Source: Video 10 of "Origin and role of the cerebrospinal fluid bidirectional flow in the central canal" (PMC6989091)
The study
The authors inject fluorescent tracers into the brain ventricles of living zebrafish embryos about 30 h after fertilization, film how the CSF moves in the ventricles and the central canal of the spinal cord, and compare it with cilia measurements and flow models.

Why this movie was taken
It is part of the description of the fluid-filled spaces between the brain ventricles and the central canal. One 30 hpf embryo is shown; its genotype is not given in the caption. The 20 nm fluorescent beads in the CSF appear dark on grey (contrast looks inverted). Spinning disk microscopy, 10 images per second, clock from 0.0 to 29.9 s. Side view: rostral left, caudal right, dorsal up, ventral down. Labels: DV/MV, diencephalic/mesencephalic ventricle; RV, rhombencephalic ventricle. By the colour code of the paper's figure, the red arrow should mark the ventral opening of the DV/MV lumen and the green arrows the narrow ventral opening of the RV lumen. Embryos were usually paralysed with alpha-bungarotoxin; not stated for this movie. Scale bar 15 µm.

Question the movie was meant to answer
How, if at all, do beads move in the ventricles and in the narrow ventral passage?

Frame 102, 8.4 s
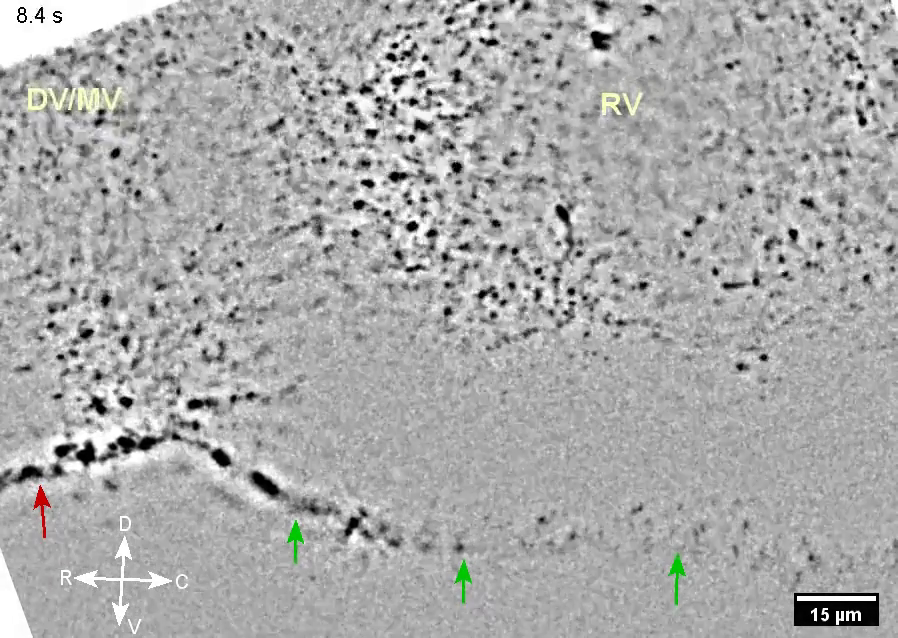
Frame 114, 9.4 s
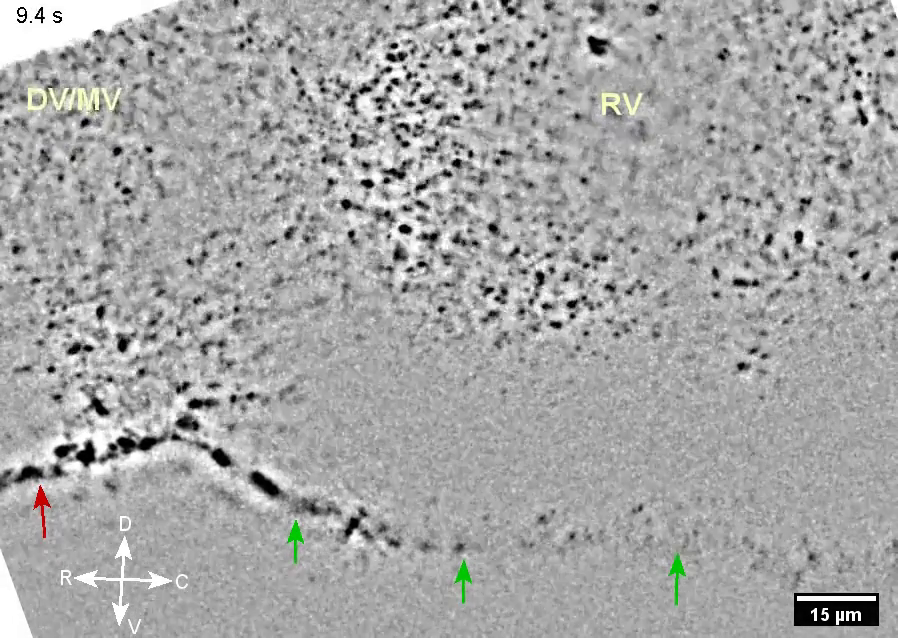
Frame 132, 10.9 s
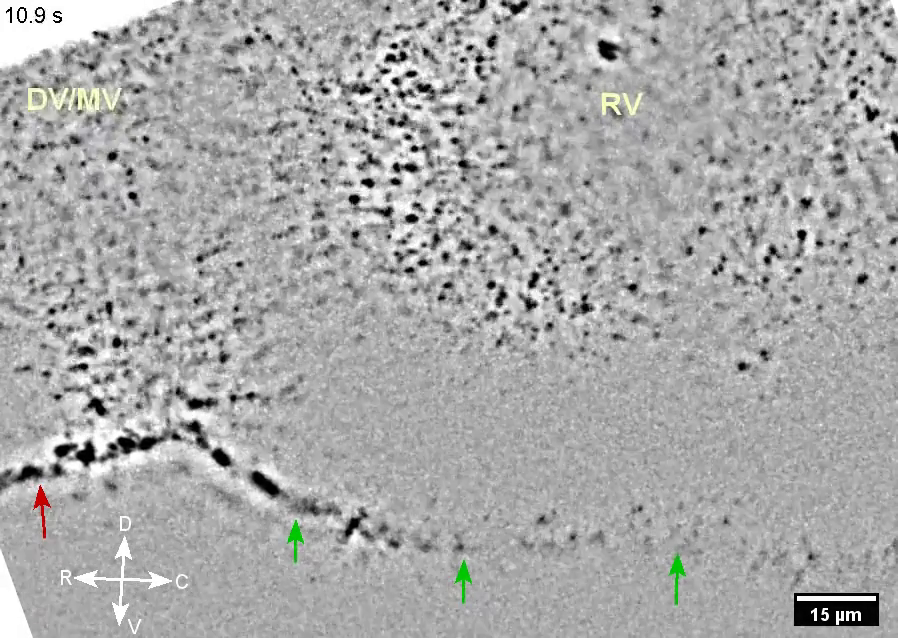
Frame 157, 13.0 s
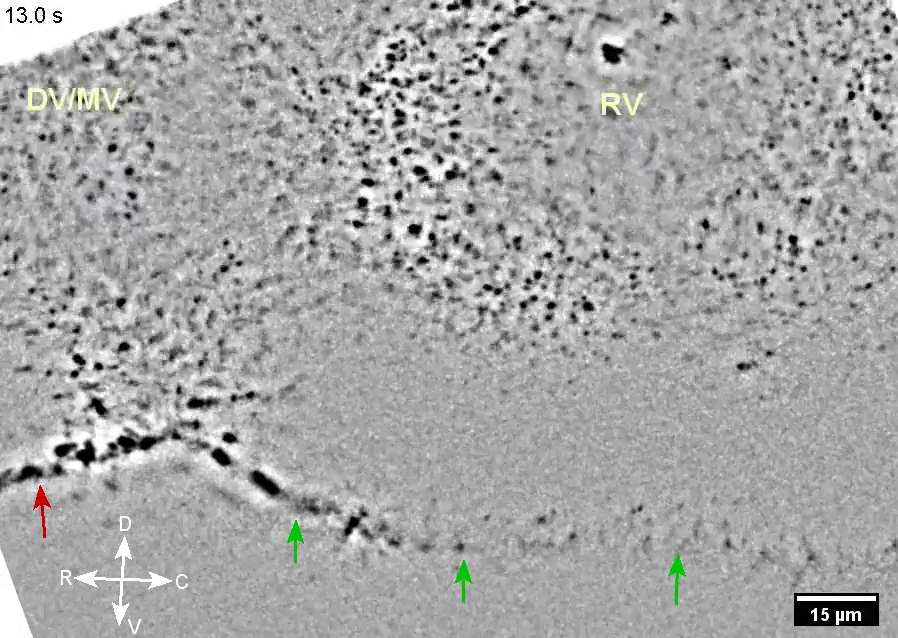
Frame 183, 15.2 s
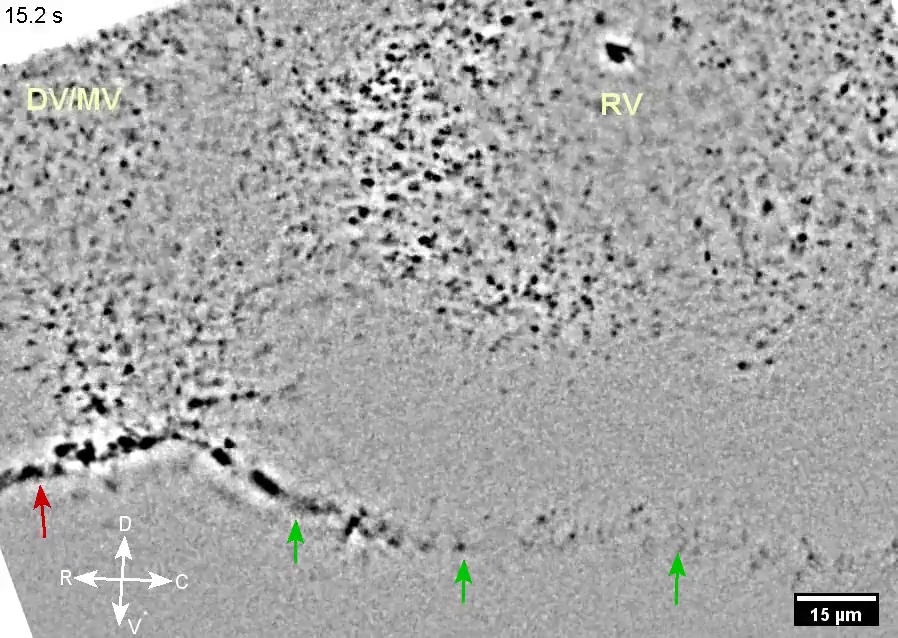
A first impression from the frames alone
A micro-vortex at the bend traps a large bead cluster for about five turns. Seen in the tracking: a cluster arriving at 9.4 s circles a loop about 6 by 5 µm, caudally on the ventral side and rostrally on the dorsal side, at about 1 s per turn until about 15 s. The RV pulse has a period of about 0.65 s, so the rotation is not simply the pulse. Inference: a driven floor plus the sharp bend makes a recirculation cell that delays material before it enters the canal. This rests on one well-followed particle.

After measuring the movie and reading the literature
Small steady whirl where brain fluid enters the canal
At the bend where brain fluid enters the narrow passage to the spinal canal of one zebrafish embryo, the fluid turns in a steady whirl a few micrometres wide, which held one clump of beads for about six seconds while three fainter clumps were seen for less than one turn.

What could not be tested comes first. No other movie of the paper films flow at this site, no cilia are visible, and there is no heart-stopped or cilia-mutant version. All that follows is one embryo in one plane.

Cerebrospinal fluid leaves the ventral diencephalic/mesencephalic ventricle through a passage about 7 µm wide, in which the paper describes unidirectional flow towards the spinal canal (Figure 7D). The first reader saw one bead cluster circling at its mouth.

The circling is real. With 60 duplicated frames removed, the cluster is linked without a gap from 9.3 to 15.9 s. It makes about two wider loops, then about 4.2 turns in a loop of roughly 6 µm, caudally along the floor and rostrally on the dorsal side, at 1.0-1.2 s per turn, and enters the passage.

One particle does not show a vortex. A census of bright movers found 4 events, all 4 turning the same way, but only 1 of 4 for more than one turn. Background beads, with the cluster period left out, rotate in the same sense in 2 of 2 windows (z 5.3 and 6.7); rotation at the bend (z 8.3) exceeds all 76 other sites (maximum 4.0). Virtual tracers circle anticlockwise from 61 of 180 seeds and clockwise from none. Against this, shuffled frames can mimic the vector-field result: circulation up to 5.3, and 89 seeds in 1 of 6 shuffles. The claim therefore rests on the ring test and the movers.

It is not the heartbeat: the ventricles oscillate at 1.54 Hz, the cluster turns at 0.92 Hz without a fixed phase, and circulation is equal in both pulse halves. A weak correlation with the pulse remains (-0.34).

The interpretation is partly supported. A steady recirculation cell is likely (about 80%). Cilia are the likely driver by the paper's own sparse-cilia model (Figure 3C2), but this is inference, and whether the bend, the narrowing or patchy cilia shape the cell is untested. 'Trapping' is one case in four; of three movers with a known end, two went back to the ventricle.

The paper shows vortices in the canal, not here; its response letter marks a convex curve with Reissner material at this entrance, without flow. A model of whole-ventricle vortices is the nearest other work. In a limited search I found no report of this cell.

Next step: fast imaging here with labelled cilia in several planes, in several embryos, heart-stopped, cilia-mutant and without Reissner fibre.

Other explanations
(1) Pulse-locked orbit or streaming: about 3%. Orbit 0.92 Hz against pulse 1.54 Hz, no fixed phase, same circulation in both halves; against me, a weak correlation of -0.34 and no heart-stopped control. (2) Cluster tethered to or swept by one cilium: about 7% for the cluster; it arrives, shifts and leaves, and background beads rotate too. A local rotary cilium as driver remains possible, and 10 Hz cannot show its beat. (3) Helical out-of-plane flow that looks closed in one plane: about 10%; not testable here. (4) Flow round the Reissner fibre or the stuck aggregates as a contributing cause: about 10%; Reissner material bends at this entrance; not testable. (5) Correlation noise: about 4%; shuffled fields can mimic circulation, but the ring test exceeds 76 of 76 control sites and the movers agree. (6) Duplicates, aliasing or drift: about 1%; duplicates removed, drift about 2 px in 30 s, rotation angle grows with lag (10, 35, 55 deg).

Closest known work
Nearest: the source, PMC6989091 (opened): recirculation from sparse or uneven cilia, shown in the central canal and in models. New here: the site (mouth of the passage), return flow where the paper describes unidirectional flow, independence from the pulse. PMC12344991 (opened, passages): model of embryonic zebrafish ventricles, cilia make one large vortex structure per ventricle and the heart a pulsatile flow; same principle, much larger scale, no cell at this mouth in the passages read. PMC9495466 (opened, passages): 2D simulated cilia with recirculating vortices; no such site. PMC4915066 (opened, passages): spinal canal branches from the ventral D/M ventricle at 30 hpf; no vortex in the passages returned. PMC6089837 (opened, passages): cilia needed for Reissner fibre assembly; no vortex at the bend. PMC7017332 (abstract only): cilia-driven flow network in the third ventricle.

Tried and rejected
Vector-peak circulation and tracer closure against shuffled pairs: the null is wide (circulation to 5.3; seeds 89 anticlockwise in 1 of 6, clockwise only or mixed in 4, none in 1), so neither is significant alone. The first two outlying ring controls lay outside the crop and were void; replaced by 76 sites (one named control, RVlow, again void). A ring on the descending flow at (150,424) gave z -3.3, the opposite sense. One script failed and was replaced. Whole-window displacement at the bend peaked near 0.9 Hz, but included the cluster and was not used. Isolated large vectors in low-signal tissue were ignored as noise.

